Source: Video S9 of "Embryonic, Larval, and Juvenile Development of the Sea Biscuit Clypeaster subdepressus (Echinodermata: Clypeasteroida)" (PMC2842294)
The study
The authors obtain gametes from adult sea biscuits collected in Brazil, fertilise the eggs, raise embryos and larvae in the laboratory, and document development by light microscopy and video through metamorphosis into juveniles.

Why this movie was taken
It is part of the description of living juveniles after metamorphosis, both postlarval (before feeding starts) and feeding ones. The animals are untreated; no stain or fluorescent marker is described, so colours should be those of the animals and surroundings. Juveniles were kept in small vessels with a monolayer of sand. They carry spines and podia (tube feet), some of them with suckered tips. Videos were taken with a digital camera on a stereomicroscope or compound microscope; which one, and the illumination for this clip, are not stated. The movie may join several clips of different juveniles. No clock or scale bar is visible in the first and last frames; playback speed, ages and magnification are not given.

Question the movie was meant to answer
How do young juveniles behave, and do they move about, and if so with which appendages?

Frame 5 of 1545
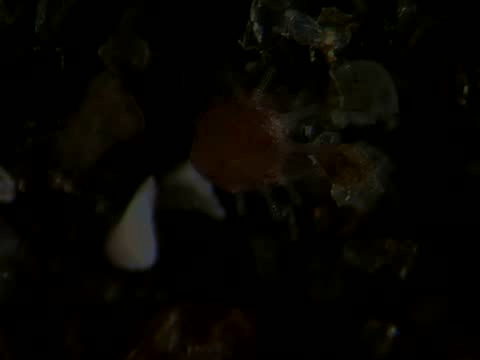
A young sea biscuit is a rounded, pigmented body about as wide as the sand grains it sits among, carrying two sets of movable appendages. Its spines are calcite rods, and in sea urchins generally each pivots on a ball-and-socket joint, swung by muscle and held by stiffenable collagen. Its podia are hollow extensions of the water vascular system: fluid pressure lengthens them, wall muscles bend and shorten them, and in other echinoids the tip disc grips by a secreted adhesive and lets go with a second secretion (PMC4857396). A nerve ring and radial nerves coordinate both sets. With few appendages and a tiny body, the juvenile could walk on spines, haul itself by podia, or combine the two, and the movie asks which it uses.

Here the juvenile lies among grains of its own size, with short, pale spines projecting from its margin on at least two sides. From one side a thicker, blurred strand reaches toward a neighbouring brown grain; it could be a spine out of focus or an extended podium. The clip is still very dark, so fine podia may be hidden, and one frame cannot show whether the animal is moving, anchored or feeding.

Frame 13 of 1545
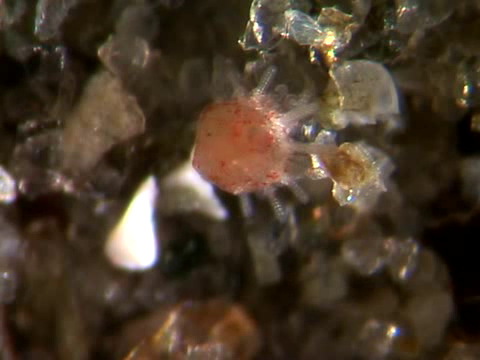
The juvenile begins a small shift toward its appendage-bearing side and already nudges what it touches. Its pigment spots move by only one to three percent of its body width, and the brown grain it faces slides away by a similar amount, while sand farther off stays put. The animal is therefore in mechanical contact with that grain. Whether spines push it or podia work on it from below cannot yet be told.

The fade-in now separates the appendages. Several spines have a ladder-like texture, as expected of the porous calcite (stereom) in echinoid spines. The thicker strand passing over the brown grain is still blurred and could be a blunt spine, while rounded translucent outlines among the upright spines may be podia. Appendages crowd one side and the rest looks bare, so the animal is probably tilted, showing much of its aboral surface. The discrete spots are probably pigment cells, which hold naphthoquinones in other echinoids.

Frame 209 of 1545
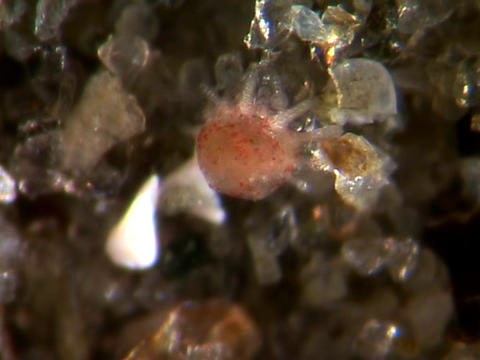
The juvenile rolls in place among the grains rather than walking away. The turn runs steadily for about three quarters of the interval and then almost stops, by which time a pigment spot has crossed the visible face by roughly a quarter of a body width toward the margin opposite the rising spines, while the outline shifts only about a twentieth of its width. Spines on one flank come into view as those opposite foreshorten or disappear beneath the body, as expected of a tilting test.

Individual spines also change angle relative to their neighbours, so muscles at their bases are probably swinging them. What turns the body is less clear: spines may push, or podia hidden underneath may pull. Rounded, translucent structures that shift between the spines are probably podial tips. The thick appendage beside the brown grain shows a blunt, ladder-textured shaft, so it is a spine lying over the grain. That grain has turned and slid by several percent of a body width, so the juvenile is pushing or pulling it, perhaps through the fainter strands below.

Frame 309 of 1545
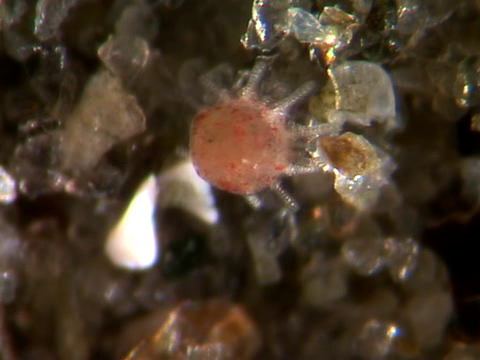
The juvenile leans slightly farther the same way, then reverses its tilt, rocking back toward its upright spines instead of committing to a walk. In the first third its outline settles by about 6% of its width away from those spines and a pigment spot follows. After a pause the spots travel back toward the upright spines by over a quarter of a body width, while the outline ends about a tenth from its start, away from the brown grain, so most of the motion is rotation. Spines on the opposite flank emerge from beneath the body, and one appendage among the upright spines curls up and is lost from view.

At least one spine is driven separately: the tallest swings roughly 20 degrees toward its neighbour, which turns less, as expected if muscles at each base are controlled independently. Spine tips against the sand could lever the body over, but podia beneath it could equally haul it, and no podium is seen gripping. The pale fragment touching the body shifts by about 5% of a body width and a nearby clear grain a little less, while more distant sand stays put, so the juvenile is probably jostling its loose footing. Rocking with so little net travel suggests repositioning or searching for purchase.

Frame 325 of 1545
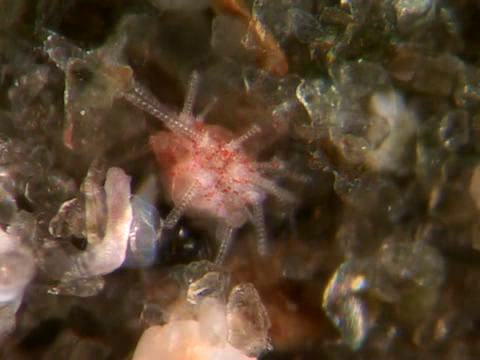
No behaviour can be read from this interval: one shot dissolves into another, so the apparent sprouting of spines and change of body shape are not a continuation of the rocking. This may be a different juvenile or the same one at another time, as the surrounding sand is different.

The juvenile now in view shows a face that carries spines as well as a fringe around its margin. Ladder-textured spines radiate in several directions, the longest spanning most of a body width toward a grain and others pointing down toward the sand. Such a spread could brace the body or supply several levers, though contact at the tips is uncertain. Pale patches around some spine bases are probably the skeletal tubercles and soft tissue of the joints, with pigment clustered between them. A rounded, translucent knob at the margin could be a podial tip, but no attachment is evident. Whether this face is oral or aboral remains unclear.

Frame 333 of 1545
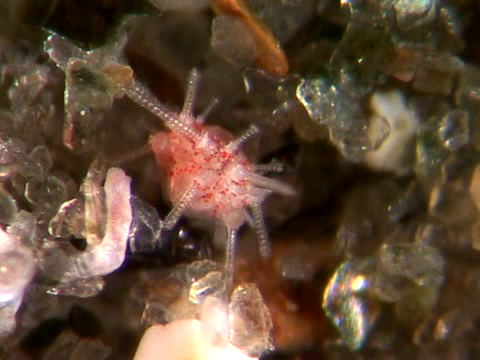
The juvenile holds its body nearly still while swinging a single spine, so that spine is being driven at its own base rather than carried by the animal. The spine on the margin nearest the large pale grain sweeps steadily through roughly 15 to 20 degrees toward its neighbour, while the pigment spots and most other spines barely change place. Muscle on one side of the joint is probably shortening as the opposite side yields. More of its shaft shows by the end, perhaps because it is less foreshortened, or simply because the dissolve has cleared.

The spine's tip crosses the edge of a clear grain, and that grain and the large pale one behind it shift by only a percent or two of a body width. The swing is therefore a light drag or probe rather than a power stroke. Another spine still reaches a clear grain that stays put, which could be bracing.

A rounded, translucent knob beside the swinging spine's base does not turn with it, so it is probably a contracted podial tip rather than part of the spine. A faint thin strand from the opposite side could be an extended podium, but it shows no clear pulling.

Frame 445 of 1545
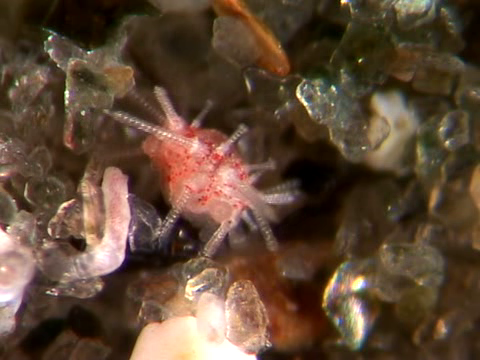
The juvenile recruits its spines one at a time, then several together. The marginal spine nearest the large pale grain completes its sweep toward its neighbour; as its tip slips off the clear grain, that grain and the pale one behind spring back by about 2% of a body width, so the spine had been pressing on them. It then reverses through roughly 80 degrees in projection and swings partway back. The body hardly moves throughout, so opposing muscles at that joint are probably taking turns, and this fits the probing reading.

Late in the interval, the long spine leaves the grain at its tip and turns with the upright spine beside it, the upright one farther. The body then shifts by less than a tenth of its width toward the curved pale fragment, while spines on the trailing flank also spread and change angle. Those trailing spines may be pushing, with the leading ones reset, but no push-off is clear and podia underneath could be hauling.

The rounded knob stays put as the spine swings past it, as a separate podial tip would, and a similar knob sits on the opposite margin with no obvious spine beside it. Neither extends. The thin strand shows no pull.

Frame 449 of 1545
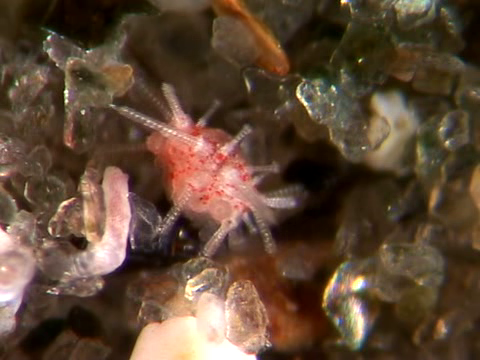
The juvenile leans over its supporting spines, moving back away from the curved pale fragment and undoing part of its last shift. The pigmented face and its upper spines move by a few percent of a body width in a few frames, while the tip of the marginal lower spine stays almost in place and its base shifts slightly. The body therefore pivots a few degrees, as if that spine were a planted strut turning at its joint. The upright and long spines turn little more than the body, so they are mostly carried by it.

A planted tip makes spine support more convincing, but it does not show what supplies the force: muscles at the joints may swing the body, or hidden podia may pull it. The faint strand still extends from the trailing side and the knob there travels with the body; neither shows a grip or a pull. Most neighbouring grains stay put, but the clear shard at the tip of another lower spine has begun to shift with that tip by a few percent of a body width, so not all the footing holds.

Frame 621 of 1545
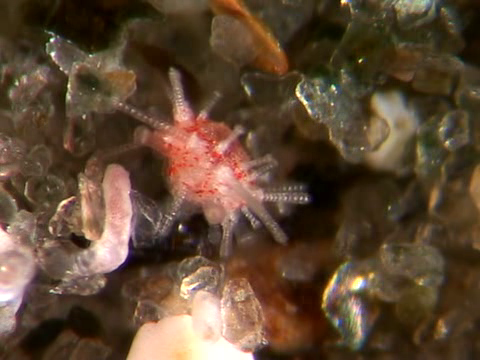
The juvenile keeps rocking on its footing without walking off. Its face tilts, eases back, tilts again by about a seventh of a body width and returns partway, while its outline ends less than a tenth from where it began. The clear shard under one lower spine rocks in step and by a similar amount, and the curved pale fragment beside it moves too, while distant sand stays put. The spine's tip stays on the shard, so the body is probably working that grain through the spine, though a hidden podium could also be attached.

Other spines follow separate courses. The marginal lower spine swings from slanting toward the curved fragment to pointing straight down, reaching its farthest toward the sand mid-interval before appearing shorter. The upright spine leans out, then returns past its starting angle. The long spine swings about 10 degrees off the clear grain's edge, comes back across it by some 20 degrees, rests there, then dips out of focus late.

Podia now look more active. The knob on the margin opposite the lower spines extends into a translucent stub with a flattened end, as a suckered tip would, and the ringed knob beside the lower spines shifts relative to them. Neither visibly grips or hauls the body, so podial pulling remains unproven.

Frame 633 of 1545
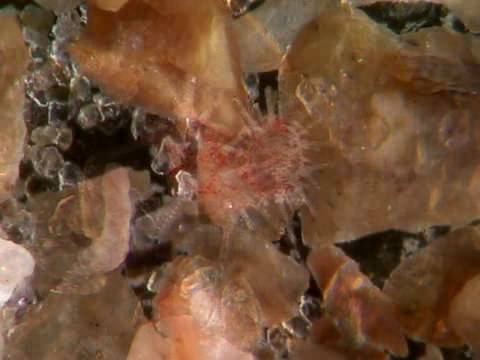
The juvenile's behaviour cannot be followed across this interval, because one shot dissolves into another. The apparent burst of fine spines is a second view emerging over the first, not growth or spine erection, and the rocking juvenile simply fades in place.

The juvenile now appearing carries many more spines, which radiate on every side from a pigmented body lying between large grains, close to a broad, pale brown one. Its true pigmentation and spine density cannot be judged while the two animals overlap. If this is a different animal, it is probably older: echinoids in general add spines as new skeletal plates form. More spines would let it share support and thrust among many levers rather than a few long struts. No podium can be identified yet, and neither crawling nor burrowing is shown.

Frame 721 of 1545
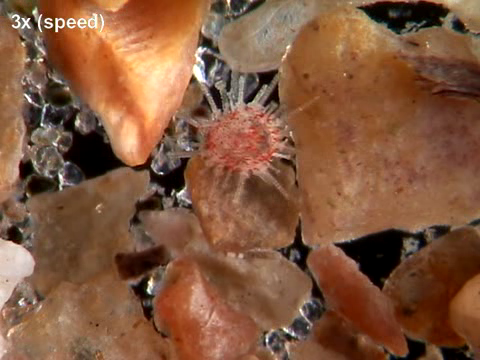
The juvenile shoves aside a sand grain several times its own size and moves into the space, the first real displacement in the movie. It mostly holds its ground early on; then, in the second half, the tip of the orange grain swings away by more than one and a half body widths, while the body follows by rather over half a width.

The grain retreats from the animal, which favours pushing over a podial pull on its near side. Ladder-textured spines lie against that tip as it starts to move, while others reach toward the large pale grain behind, which stays put and could serve as a backstop. Basal muscles would then turn these rods into levers, though hidden podia may help drive the body. The brown grain underfoot also shifts, so some force is being lost through loose footing. The caption says 3x, so the real push is slower.

The clear view shows this juvenile exposed on a grain with fairly long spines all round. A few clubbed or disc-ended appendages stand among them over the gap, and some are probably podia, but none is seen gripping the orange grain.

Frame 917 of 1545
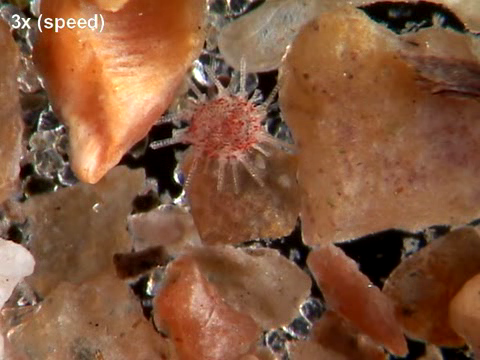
The juvenile advances into the gap it opened, then backs out, so this is an exploratory shove rather than a committed walk. Early on, the orange grain's tip swings away by about two-thirds of a body width. It then rocks partway back and is displaced again, while the body follows by nearly a full body width. Midway through the advance a long spine spans the gap to the stationary pale grain, which strengthens the backstop idea; as the body moves on, that spine no longer reaches it.

The animal then retreats over most of that distance and ends about a third of a body width from its start. The orange grain stays put during the retreat, so spines facing it may now push off from it, though podia gripping the grain underneath could pull the body back. That grain turns and shifts as the animal leaves and returns, so footing remains loose. Spines re-aim individually throughout, but no podium is clearly seen gripping.

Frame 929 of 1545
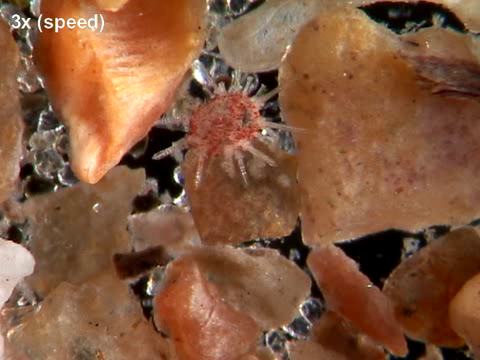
The juvenile ends its retreat and repositions where it stands, tilting slightly while re-aiming its spines. A dark patch and nearby pigment shift away from the large pale grain and toward the spines farthest from the brown grain, by about a tenth of a body width and mostly late, while the outline barely travels. Those far spines foreshorten, so the body is rotating.

Spines also move individually. The most upright one swings toward its neighbour, returns, then foreshortens, while one on the orange-grain side dips steadily by 10 to 15 degrees; antagonistic muscles at separate joints probably produce these strokes. Late on, a slender appendage overlaps the pale grain's edge, perhaps bracing there again, though contact is unproven and it could be a podium.

The surrounding grains stay essentially still, so this is a low-force adjustment. Rounded translucent knobs between the lower spines may be podial tips on the brown grain, which would let podia tilt the body, but no grip or pull is clear.

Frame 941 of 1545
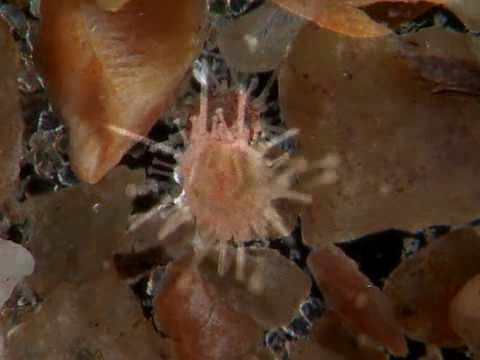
The juvenile's behaviour cannot be followed here, because its shot dissolves into another; the second body and its upright spines are a new view, not growth or movement. Before it fades, the first animal holds its place with its spines nearly still, so the retreat seems to have ended in rest.

The juvenile now emerging has a paler, less densely pigmented body ringed by ladder-textured spines pointing in many directions. Shorter appendages stand among them, some with flared ends and some ending in blurred, rounded knobs. One beside its flank has a ringed, disc-like end, as expected of a suckered podium; no grip is shown yet. A yellowish-brown ring surrounds a redder centre. This could be gut seen through a thin body wall, which would fit a feeding juvenile, or the arrangement around a mouth, but the brown grain from the outgoing shot still overlaps it. Its age, which face it shows and whether it moves remain open.

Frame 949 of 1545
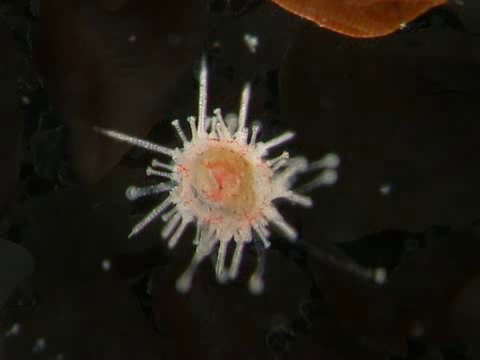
This juvenile is searching with a tube foot while its spines and body stay still. On one flank, a slender podium reaching roughly a body width swings its knobbed tip through about 15 degrees, with little change in length. Longitudinal muscle shortening along one side of its pressurised wall would bend it this way. The tip sweeps freely, so it is not gripping, and the body does not follow, so this is probing rather than hauling. The other blurred podia hold position at a different depth from the sharp spines, and whether they are attached is unclear.

As the dissolve clears, the short appendages with flared ends show ladder-textured shafts, so they are small club-shaped spines; the podia are smoother with rounder tips. Long pointed spines and short clubbed ones suggest a division of labour, as between primary and miliary spines in sand dollars. The yellowish-brown area with its redder centre belongs to this animal and is probably gut or other internal tissue. It shows none of the wide, ringed mouth area seen in oral views of feeding juveniles from the same study, so this is probably the aboral face.

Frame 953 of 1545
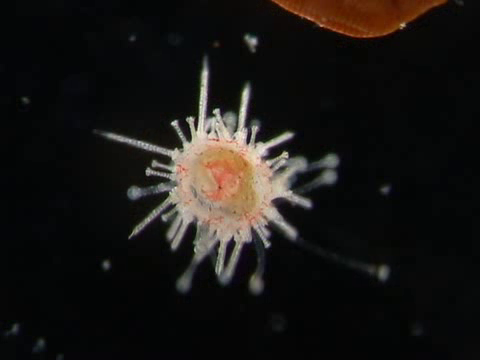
The juvenile's searching podium nearly comes to rest: its tip advances only another couple of degrees and the stalk stays about as long, so its wall muscles are probably holding it extended against internal fluid pressure. The tip is still drifting, so it has probably not gripped, and no pull on the body follows. One upright spine leans very slightly toward its neighbour, close to the limit of what can be read, and the body stays put.

With the outgoing shot gone, this animal proves to lie on a nearly bare surface, with the large ridged brown fragment out of its spines' reach. It therefore has no grain to lever against, and its podia would have to grip the floor itself. Several knobbed podia around the margin stay in place, blurred at a different depth from the spines. That would fit anchoring on the floor below, but unattached podia could simply be held still.

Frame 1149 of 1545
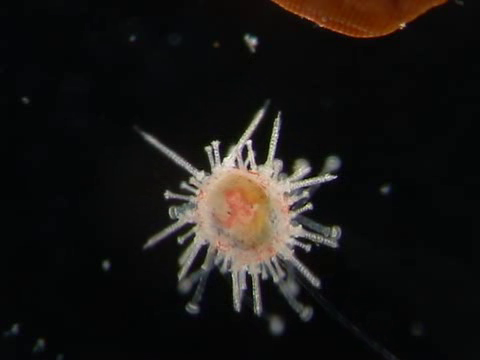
The juvenile is now crawling on its podia, travelling roughly two-fifths of a body width away from the brown fragment while the surrounding debris stays put. Some blurred podial tips hold the same spots on the floor as the body moves. On the advancing side, the distance between one such tip and the body shrinks, as expected if its suckered tip grips and longitudinal muscle in its wall shortens. This settles my earlier doubt in favour of anchoring for at least some podia.

Other podia reposition separately: one of a neighbouring pair of fixed tips leaves its spot past mid-interval, and several ringed discs come into focus at the spines' level, apparently lifted. Staggered release would keep the animal held while others search.

The long podium extends and sweeps ahead until its tip leaves view, so it is still exploring, not hauling. The long spines swing independently in open water, where they cannot push, although hidden spines underneath could contribute.

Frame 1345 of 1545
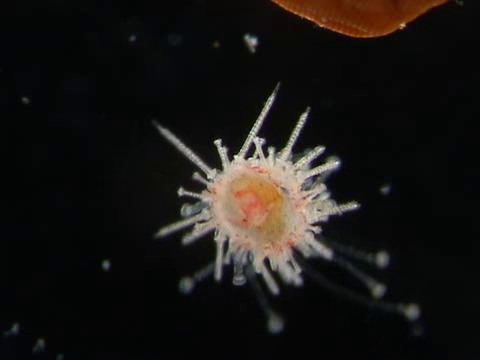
The juvenile stops making headway and shifts its weight over a set of anchored podia. Its body drifts sideways, moves farther from the brown fragment, then swings back late, tracing a small loop with a net shift of about a sixth of a body width. At least three blurred podial tips around it keep their spots on the floor throughout. The anchor on the side away from the fragment stretches a visible stalk as the body withdraws, while the gap to the anchor on the fragment side shrinks. This fits opposing podia pulling in turn as wall muscles shorten on one side and yield on the other.

Other podia remain free to search: a ringed disc rises between the upper spines, extends, then withdraws, while three long podia fan out from one flank by the end. Their tips keep changing position, so they show no lasting grip. The long spines still swing separately in open water. The red internal area loses its lobed outline, possibly from gut contraction, though the tilt of the body could alter it too.

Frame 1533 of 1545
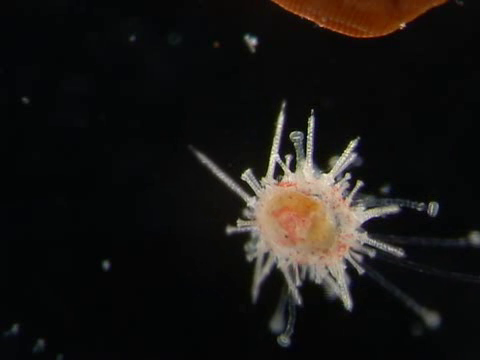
The juvenile resumes crawling, now toward the flank where the long podia fanned out, and covers about two-fifths of a body width. Roughly half of that comes in a quick stretch within the first quarter of the interval. The leading podium's tip reaches its spot on the floor only as this stretch ends, so other podia, or spines hidden underneath, must have supplied the fast travel. Once down, that tip keeps its place while the body closes the gap by about a quarter of a body width, as expected if adhesive holds the disc and longitudinal wall muscle shortens. None of the long leading podia showed such a lasting grip before.

The anchor on the fragment side is gone from its spot after the fast start. A trailing podium stays fixed, its stalk stretching as the body leaves, until past mid-interval; it then lets go and withdraws toward the body. Another anchor holds throughout, while a free podium with a ringed disc extends past it. Other leading podia extend and sweep ahead, one out of view, and a ringed disc rises between the upper spines.

Planting ahead, hauling and staggered release make a crawling cycle. The long spines swing without touching anything, so on bare floor podia probably supply most of the thrust, although short spines underneath remain hidden.

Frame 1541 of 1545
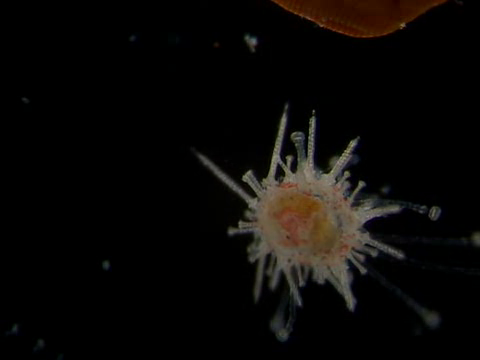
The juvenile slows to a creep, still edging toward the flank where its long podia fan out, by only about 3% of its body width. On that flank, one podial tip stays fixed to the floor as the body closes in slightly, and a blurred tip at the lower margin also holds its place. This fits continued grip with little further shortening of the podial walls.

The free appendages keep working separately. A ringed disc beside the held lower tip draws a little way toward the body late on, probably by longitudinal muscle shortening, while a raised leading podium sweeps its disc a few degrees. A spine on the trailing flank swings away from its neighbour, opening a gap without contacting anything visible, so its own basal muscles probably move it.

The crawling view still favours podia as the main drive on bare floor, whereas spines appeared more involved among grains. Hidden undersides leave both contributions unquantified, and the scene now fades.

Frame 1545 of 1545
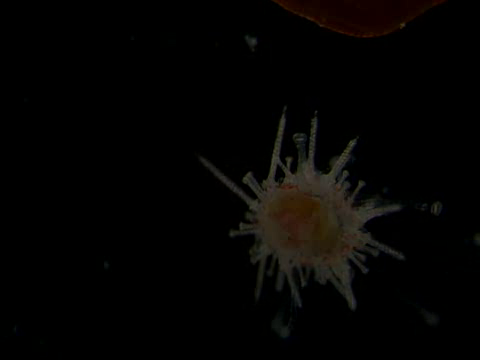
The juvenile all but stops, holding its stance on planted podia as the movie ends. Its body shifts by no more than about 1% of its width, and the floor-level podial tip on the leading flank keeps its place, so its grip is probably maintained without measurable hauling. The clearest movement is in the raised leading podium, whose disc swings a few degrees farther toward the brown fragment and then holds, probably as wall muscle shortens along one side. The faint stalks of the other leading podia are lost to the fade, which is no evidence that they withdrew.

Overall, the movie answers that young juveniles do move about. On bare floor, planting, shortening and releasing podia match the crawling best. Among grains, spines probably brace and push as the animal rocks and shoves, though podia hidden underneath could share that work.

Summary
A juvenile sea biscuit moves with two sets of appendages: calcite spines swung by muscles at their bases, and hydraulic podia that extend under fluid pressure, bend and shorten by wall muscle, and probably grip by adhesive. The movie joins four shots, probably of different animals or occasions; times are frame numbers.

Among sand (5–309), a juvenile rolls its body by over a quarter of its width one way and back with little travel, nudging the grains it touches. In the second shot (333–621), spines swing one at a time over a nearly still body, which then leans over a planted spine tip (445–449) and rocks twice, a shard under another spine rocking in step (449–621). In the third (captioned 3x), a juvenile displaces a grain several times its size, advances nearly a body width into the gap, then backs most of the way out (about 680–929).

On nearly bare floor (949–1545), a podium first searches freely. The juvenile then crawls (by 1149), shifts over its anchors (by 1345), crawls again (by 1533) as a leading podium plants and a trailing one lets go, and almost stops by the end.

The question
Young juveniles do move about: they rock, lean, probe, shove grains and crawl. The movie answers this clearly, but only partly answers which appendages drive the movement. On bare floor, podia are the best-supported drive: between 953 and 1533 several tips stay fixed while the body closes in or withdraws, and the long visible spines swing without touching anything. In another echinoid, a regular sea urchin, locomotion soon after metamorphosis is also attributed to the podia (PMC6972954). Short spines underneath could still help, and the fastest crawl (about 1345–1390) came before the visible leading tip had settled. Among grains, spines probably brace and push (325–337, 445–621, 680–917), but podia beneath the body are hidden and could share the work. The movie does not give ages, true speeds or whether postlarval and feeding juveniles differ.

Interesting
First, the juvenile probably changes its drive with the substrate, using spines among grains and podia on open floor. I am moderately unsure, because the shots may show different animals or ages. Filming one individual from below through glass, with and without sand, would test this.

Second, long spines swing separately in open water, where they give no thrust (1149–1541). They could be sampling for contacts, or podial and spine activity could be only loosely coupled. The swinging is clear; its purpose is a guess. Tracking spine angles and podial attachments together, then touching single spines with a fine probe, would show whether contact redirects them.

Third, the red area inside the yellowish-brown region becomes lobed during the first crawl (about 1105–1180) and by about 1210 looks again much as it did at the start. Gut contraction in a feeding animal could do this, but the body tilts at the same time and could produce it too, so my confidence is low. Feeding coloured algae to some juveniles, starving others and filming them held level would separate these explanations.

